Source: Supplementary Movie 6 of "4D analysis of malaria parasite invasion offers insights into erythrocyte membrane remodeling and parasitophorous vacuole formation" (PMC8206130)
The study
The authors film Plasmodium falciparum (3D7) merozoites meeting living human erythrocytes in 3D over time, and measure what happens to the host cell membrane, with and without inhibitors.

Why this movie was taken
It compares the shape of the host surface in an untreated parasite-erythrocyte encounter and in one with R1 peptide, which blocks formation of the tight junction between parasite and host. Erythrocyte membranes were labelled with Di-4-ANEPPDHQ, segmented and turned into triangulated surface meshes. What is shown is this computed surface, not raw fluorescence. Colour is local Gaussian curvature: red negative (saddle-like), pale yellow near zero, blue positive (dome- or bowl-like); where a colour bar is shown it runs from -2 to 2 per µm². Axes are in µm. Volumes in this set of experiments were taken about every 2.8 s; no clock is visible in the frames checked. The movie opens with a title card; the exact order or layout of the two conditions is not certain from the frames checked.

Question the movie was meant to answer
How is the erythrocyte surface curved, where and when, during contact with a parasite, and does this differ with R1 peptide?

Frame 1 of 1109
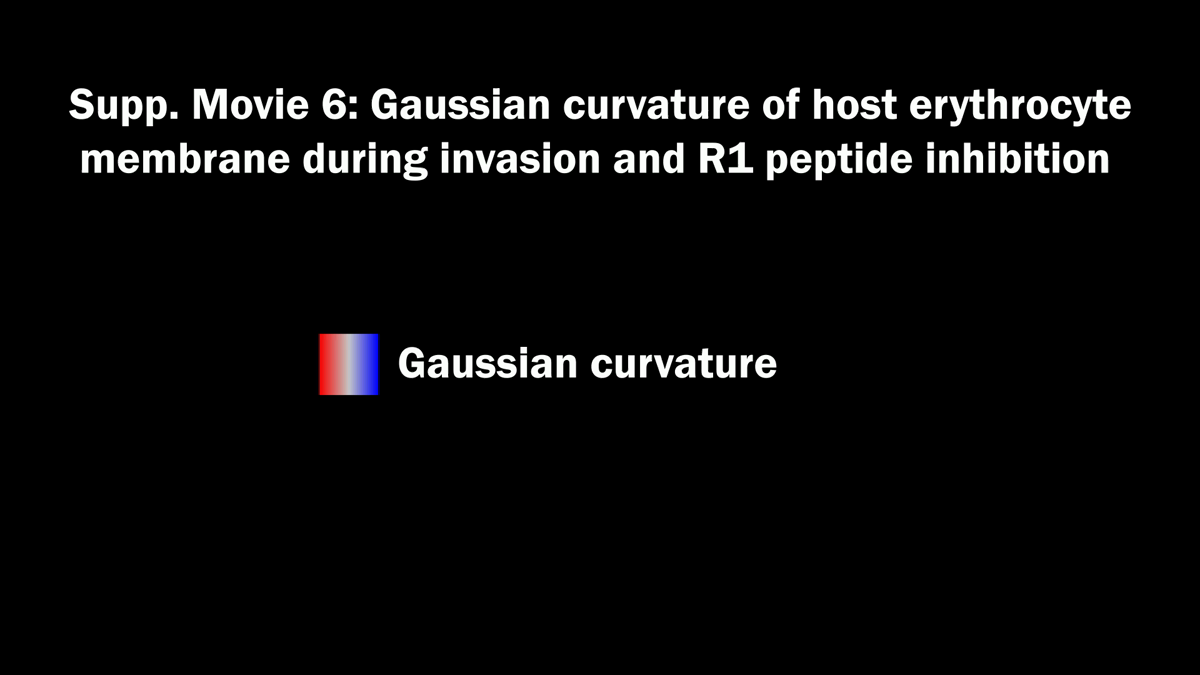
The system is a human erythrocyte meeting a *P. falciparum* merozoite, a parasite only a micrometre or so long that must get inside a cell with no endocytic machinery of its own. The erythrocyte's shape comes from a lipid bilayer anchored to an elastic spectrin-actin skeleton, so it bends readily but resists stretching. From other work, the merozoite first attaches and often deforms the host, then turns its apical end toward the membrane and secretes RON proteins into it. Parasite AMA1 binds the inserted RON2, forming the tight junction. The parasite's actomyosin motor drives entry through this ring, while host membrane and parasite lipids form the parasitophorous vacuole. The host often becomes spiky (echinocytosis) afterwards.

R1 peptide occupies AMA1's RON2-binding groove, so it should block the junction while leaving earlier contact possible. The comparison can therefore separate host bending that needs the junction from bending caused by attachment or secretion. A pit should have positive Gaussian curvature in its bowl and negative curvature around its saddle-shaped rim; because domes are also positive, the surface shape must tell the two apart.

No cell is visible yet: the title card only names invasion and R1 inhibition, so the erythrocyte's starting state remains unknown.

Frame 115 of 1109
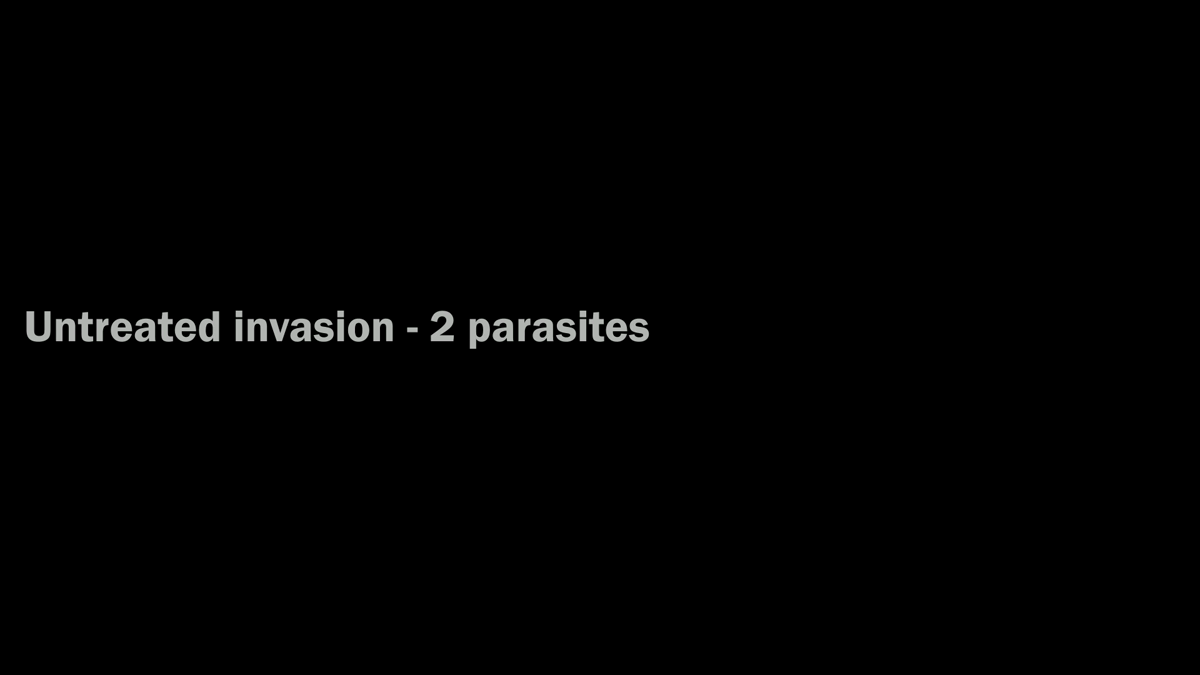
The untreated encounter comes first, and its label says two parasites are involved, so AMA1 is free to bind RON2 and each merozoite could build its own tight junction. No erythrocyte surface has appeared yet, so nothing about its shape or either parasite's progress can be read.

Two invaders change what to look for. If both enter the same erythrocyte, which the label does not settle, each should bend the membrane at its own site and on its own schedule, because each secretes its own RON complex and runs its own motor. The sites would still share one spectrin skeleton and one limited reserve of membrane area, so the second merozoite may meet a host already deformed by the first. Two separate bowls with saddle-shaped rims would suggest two local entry sites, whereas bending across the whole cell would point to a shared host response. The mesh shows only host membrane, so the parasites' positions must be inferred from these deformations.

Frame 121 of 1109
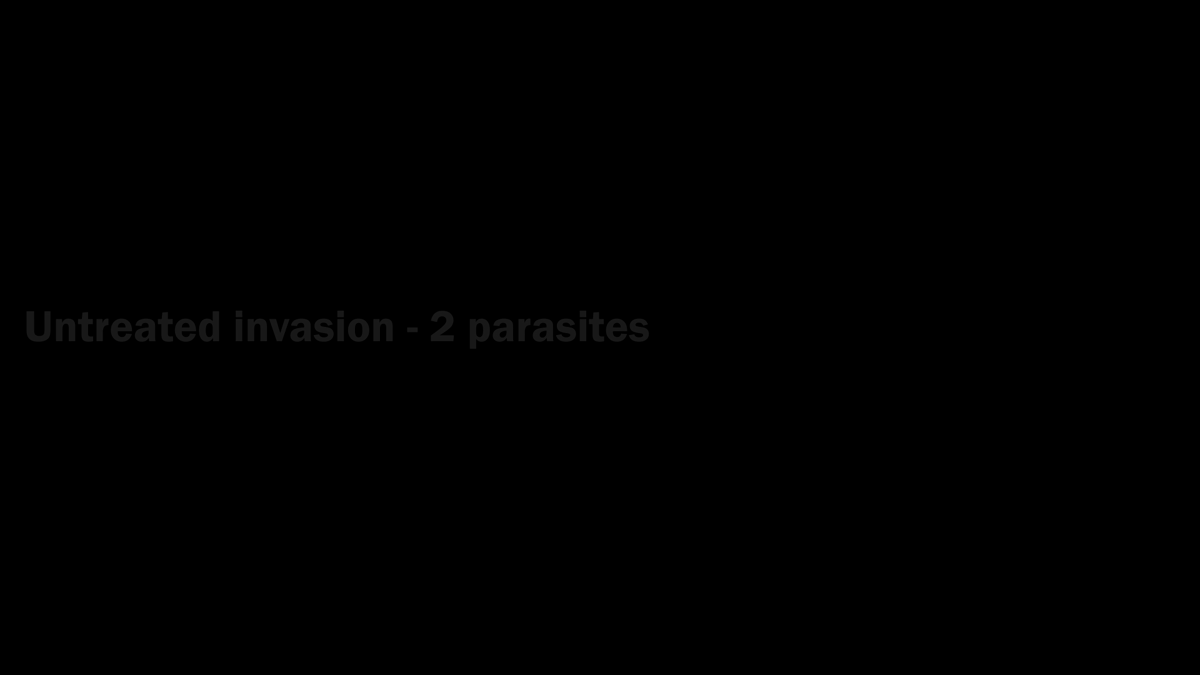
Neither the erythrocyte nor the two merozoites can be followed yet: the untreated label is only fading out, so this interval says nothing about attachment, junction formation or entry, and no biological time can be assigned to it.

The first erythrocyte surface to appear will need care as a baseline. A resting discocyte is already curved without any parasite: its rounded rim should have positive Gaussian curvature, its central dimples are shallow bowls that are also positive, and a saddle-shaped band should join the two. A merozoite's pit should differ mainly in scale, because wrapping a body about a micrometre across demands much tighter bending than the dimple of a cell seven to eight micrometres wide. Probably the most useful early sign of contact will therefore be a small, strongly curved patch that persists at one place over successive volumes, rather than positive or negative curvature as such.

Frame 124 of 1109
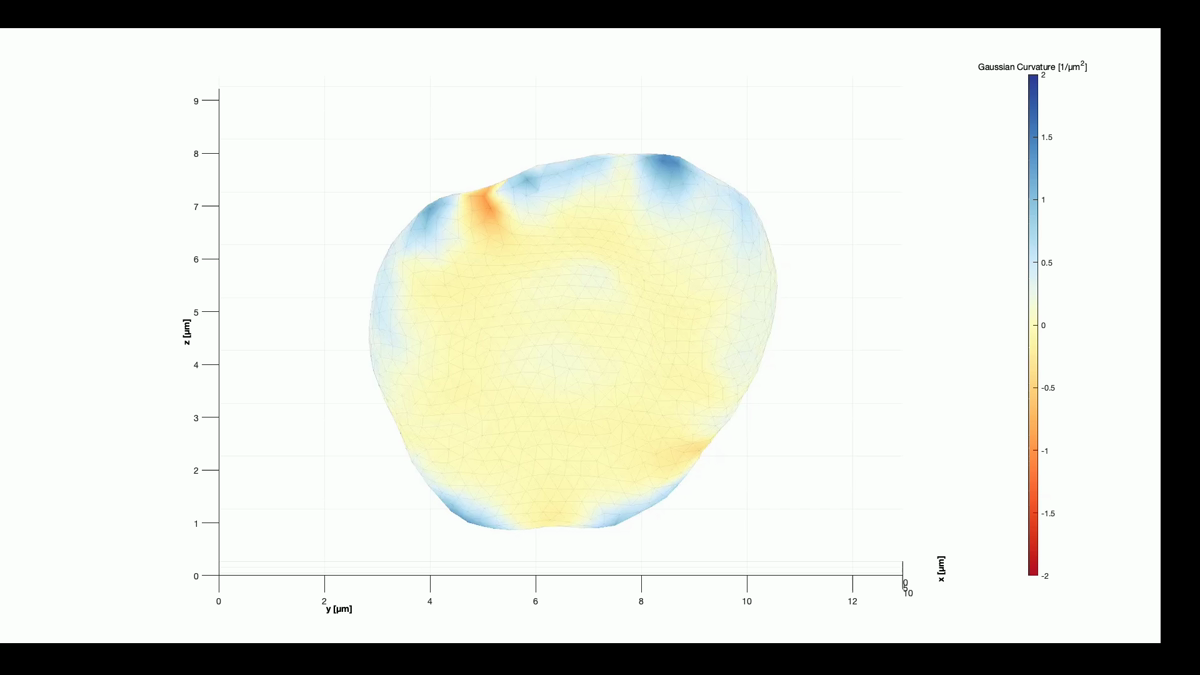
The erythrocyte begins as a broad disc about 7.5 µm across, seen face-on, but its rim is already uneven. Its face is nearly flat in Gaussian curvature, with only faint positive patches near the middle that fit a shallow dimple, so the spectrin-supported membrane is relaxed over most of this side.

The strongest saddle lies at a notch in the upper rim, near -1 per µm², between two dome-like shoulders about 2 µm apart. There the membrane is probably still rounded across the cell's thickness but dips inward along its outline, making a shallow groove rather than a pit wrapping a parasite. Bending on the micrometre scale suits a merozoite pressing on the rim, but an unparasitised cell can also have such irregularities. Weaker saddles lie elsewhere on the rim, and a sharper dome sits farther along the top, so neither merozoite can be placed yet. The surface holds still here; whether the notch persists or deepens will be the test.

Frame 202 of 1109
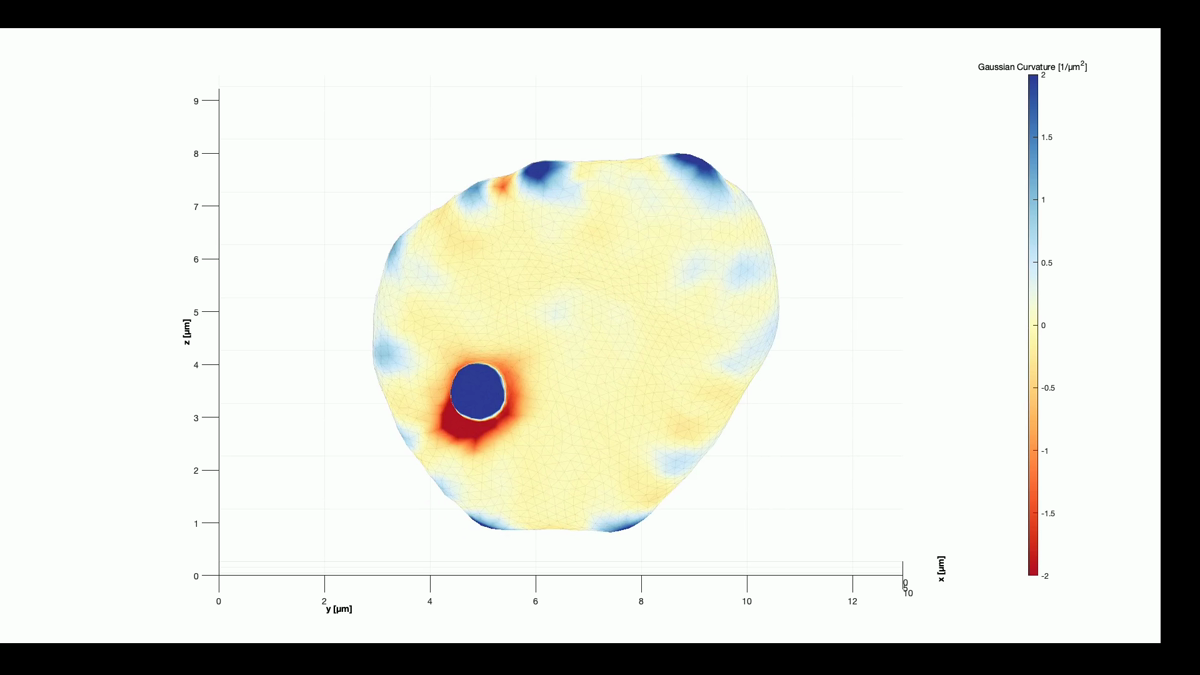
The erythrocyte now wraps or bulges tightly around something merozoite-sized, probably the first parasite's entry site. The membrane there was nearly flat until late in the interval. A small positive patch then appeared near 1.5 per µm², and within three more volumes it sharpened into a disc about 1 µm across, above 2 per µm², ringed by a strong saddle. A bowl of that radius would have a curvature near 4 per µm², so the values fit host membrane closely lining a parasite, with the ring as its neck. The stronger saddle on one side suggests a tilted pit. Seen face-on, though, an outward bulge would give the same signs, and the mesh cannot show whether a tight junction has formed.

Most of the cell face stays near zero, so the severe bending is local. The rim notch, however, repeatedly deepens and relaxes, passing -1.5 several times and reaching about -2 per µm² in the one volume before the patch appears, when the faint central dimple also breaks into ripples. That could be the host flexing as a merozoite engages it, but the notch lies almost 4 µm from the pit and never becomes a bowl, so it is probably not an entry site. No second pit is visible on this face.

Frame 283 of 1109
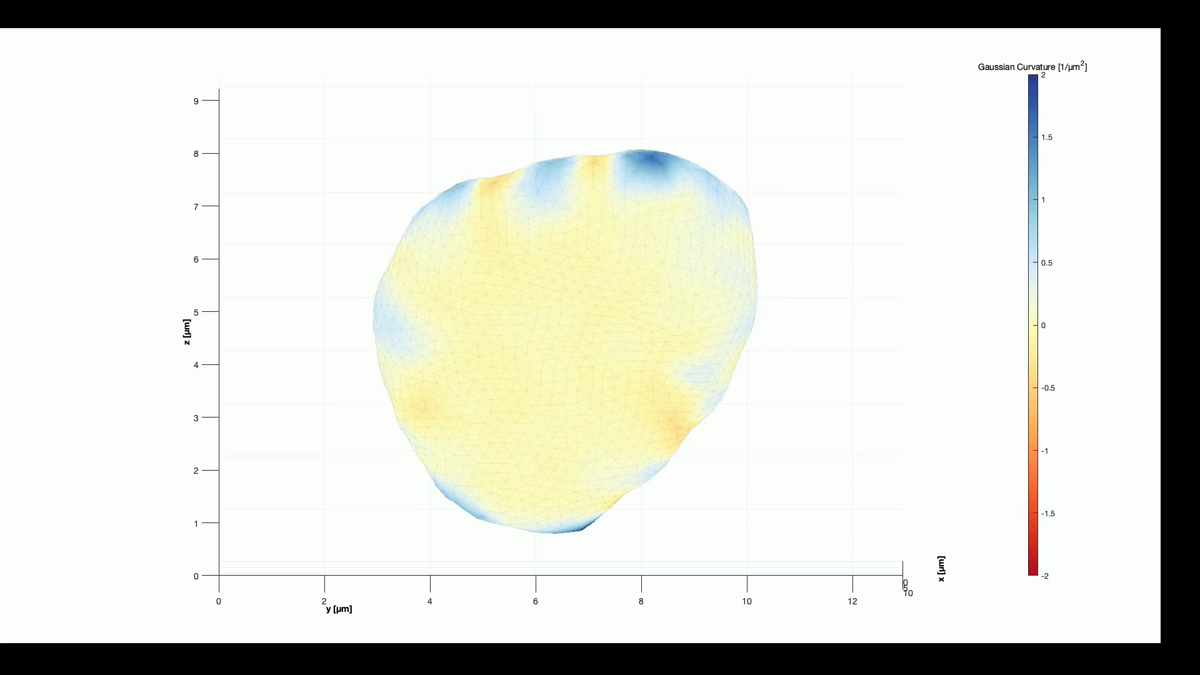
The erythrocyte takes in two merozoite-sized pits that briefly overlap, as expected if two parasites enter it on slightly staggered schedules. The first pit deepens until its floor opens in the mesh and one can see through the cell, with a saddle-shaped inner rim around the gap. An outward bulge could not do that, so this pit points inward and spans most of the thin cell; the gap itself probably means the pit floor and the far membrane lie too close to separate. In its last volume the first pit is still a narrowing bowl with a strong neck when a new positive patch appears about 3 µm away. The first then vanishes within one volume, after about seven in all, roughly 20 s at 2.8 s each. The second gains its own saddle neck, becomes an elongated bowl nearly 1 µm long, shifts by about half a micrometre and disappears just as abruptly after about ten volumes. Their coexistence rules out one pit drifting.

Probably each neck seals behind its parasite, separating the nascent vacuole from the outer surface, so the mesh loses it. Release of a parasite and elastic recoil could look similar, since internalised parasites are not shown. The face-on outline, steady until the first pit closes, falls by about 8% in all, mostly while the second is open, and stays lower. That fits membrane going into vacuoles or a cell growing rounder.

The face then stays nearly flat: shallow saddles reappear along the upper rim, and a weak one persists near the second site, where it predates that pit. This is not echinocytosis.

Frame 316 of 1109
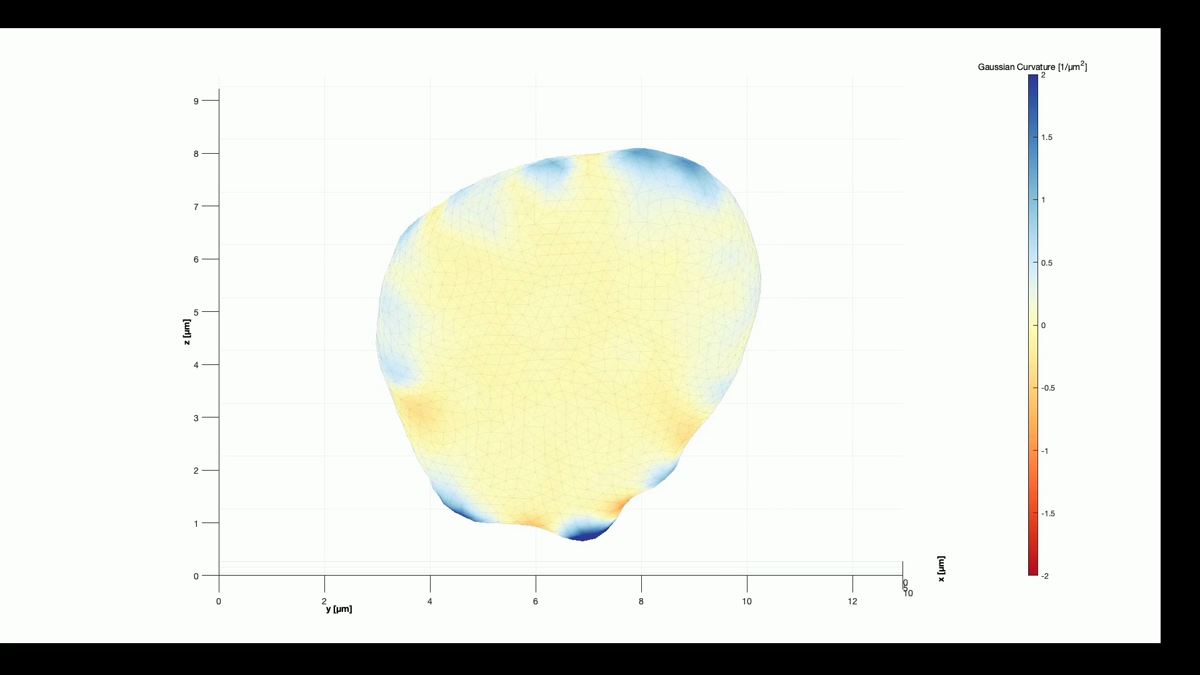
The erythrocyte keeps both entry sites closed: its face stays near zero Gaussian curvature and neither pit reopens. That fits sealed necks with parasites inside, but membrane that recoiled after losing a parasite would look equally flat, so this does not settle entry.

The rim is less quiet. Dome-like patches along the upper edge strengthen, fade and shift between volumes, one shoulder twice exceeding 2 per µm² before relaxing, which suggests membrane fluctuation or mesh noise at a sharply bent edge rather than progressive deformation. Two weak saddles low on opposite sides fade to near zero in some volumes and return in others, so there is a recurring slight narrowing above the lower lobe rather than a fixed one.

That lobe bears a short-lived outward bump at much the same stretch of edge three times: early, midway and again at the end. Each rises to about 1.5–2 per µm² beside a saddle, and the first two are gone by the next volume. A stretch of rim that bends out and recoils this readily is probably locally compliant, or poorly resolved by the mesh, and it is not behaving like an echinocytic spicule, which should stay once formed.

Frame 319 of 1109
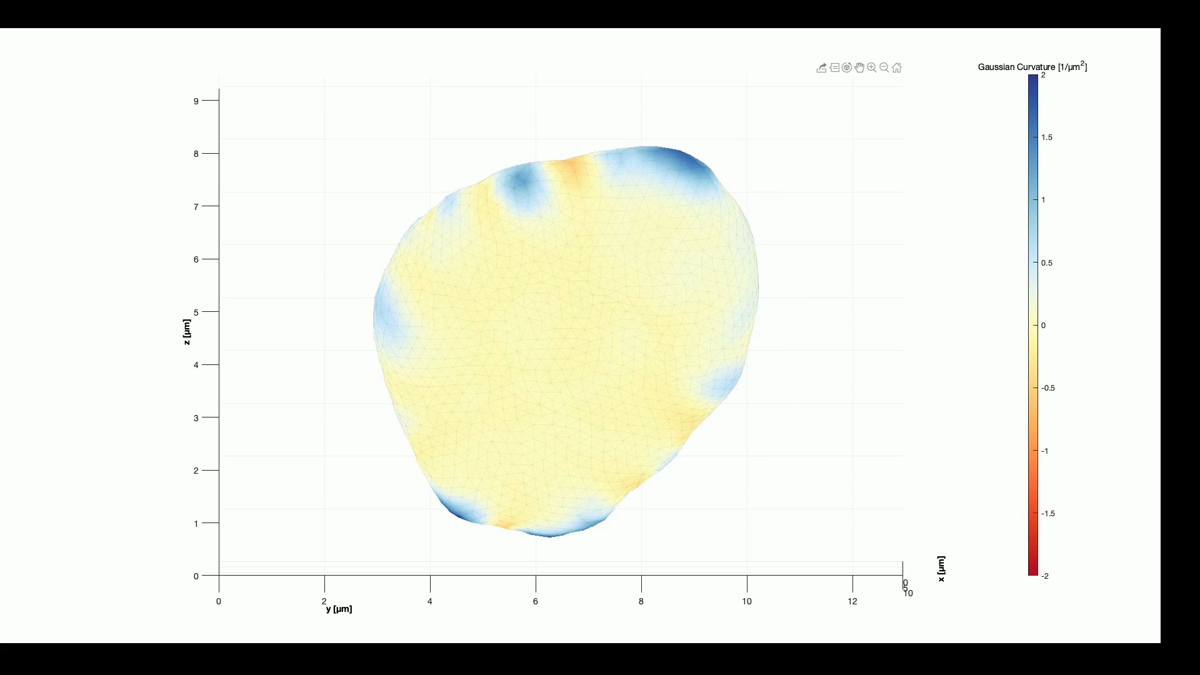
The erythrocyte loses the lower bump almost as soon as it formed: the narrow projection relaxes into a broader, gentler arc, and its flanking saddles weaken. This counts against an early echinocytic spicule, since in other work the spiky shape lasts 5–10 minutes once it forms (PMC4344246). An elastic spectrin-supported membrane can recover from bending in well under a second, so a brief fluctuation could come and go between volumes; a segmentation error at the thin edge would look the same.

The low saddle on one side also fades to near zero while a weak partner remains, again a wavering narrowing rather than a stable one. On the upper rim, a dome-like patch strengthens to just over 1 per µm², and a saddle of about -0.5 forms between it and the far shoulder. That saddle lies more than 1.5 µm along the rim from the original notch, so it is a new flexure and not the old groove returning. Without an encircling neck, this is probably more rim variation, not a third pit. The broad face stays nearly flat, with no sign that either entry site has reopened.

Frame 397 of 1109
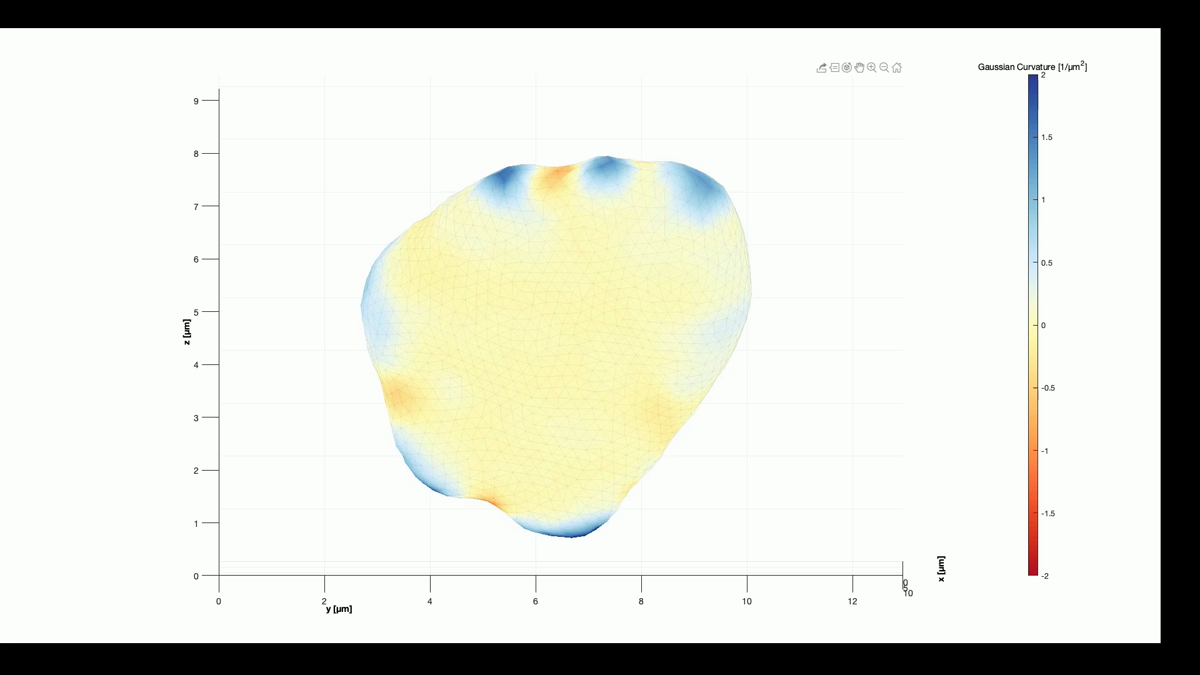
The erythrocyte keeps fluctuating at its rim without a sustained new deformation, and its broad face stays near zero Gaussian curvature, with neither entry site reopening. The lower lobe smooths, sharpens at one corner, forms a narrow bump near 2 per µm², then bulges off to one side, flattens and broadens again. Because the protrusion keeps changing place and width, it still does not behave like an anchored echinocytic spicule. Its recurrence at one end could reflect a locally compliant membrane, but this edge also lies at an extreme of z, where axial blur could destabilise the mesh.

The weak saddles on opposite sides above this lobe come and go but keep to the same places, so the shallow narrowing is a recurring feature. On the upper rim, the far-shoulder dome strengthens and fades repeatedly while its neighbours wax and wane. A saddle between them also recurs, but at shifting positions, ending near -0.7 per µm² well over 1 µm from the original notch, whose place is now occupied by a dome. The rim is therefore flexing along its length rather than at one contact site. None of these bends becomes a necked pit, so there is no sign of a third entry.

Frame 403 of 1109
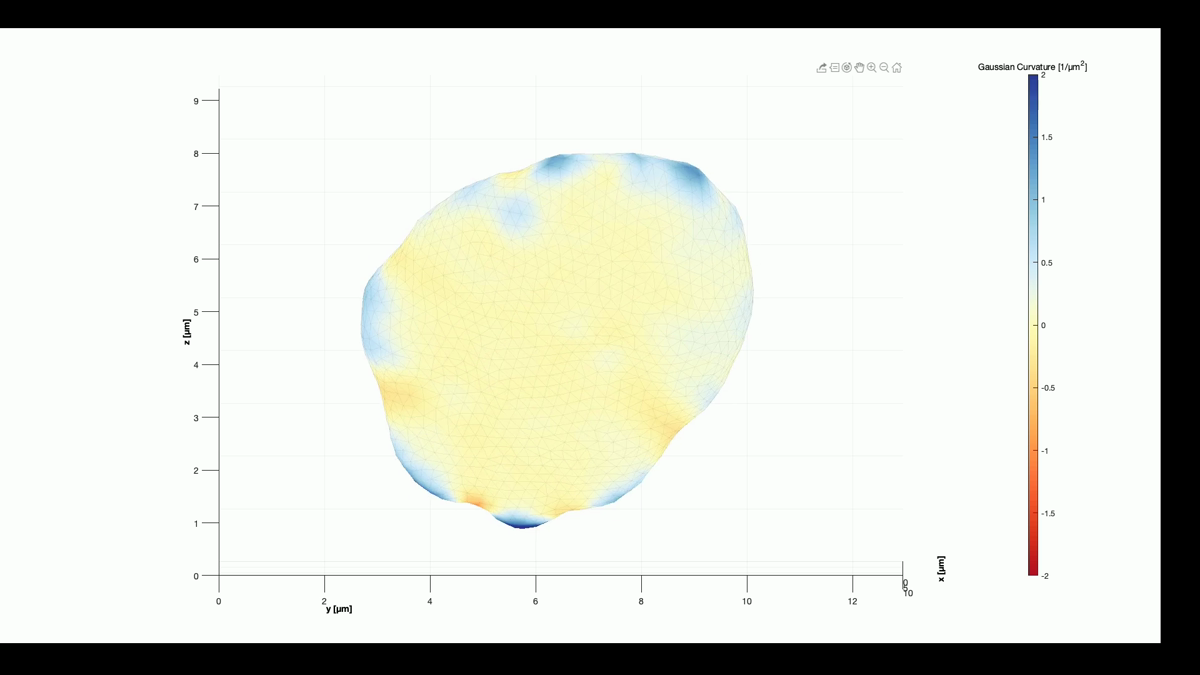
The erythrocyte reshapes in one step between volumes and then holds, with no entry site reopening. Along the upper rim, the dome now occupying the original notch relaxes and the saddle beside it fades almost to zero, so neither bend marks a fixed contact site. Just inside that rim, a rounded patch about 0.7 µm across appears at roughly 0.4 per µm². Both earlier pits began as small positive patches, but those were already near 1.5 to 2 per µm² when first seen; this one is far weaker and has no saddle neck. It could be an early indentation, but a slight swell displaced from the rim is at least as likely.

At the opposite end, the broad lobe gives way to a narrower bump near 2 per µm² with saddles on both sides, while the adjoining edge fills out. The bump has moved about 1 µm, which again fits a shifting fluctuation or unstable mesh edge better than an anchored spicule. The paired saddles above it persist, supporting a recurring shallow narrowing.

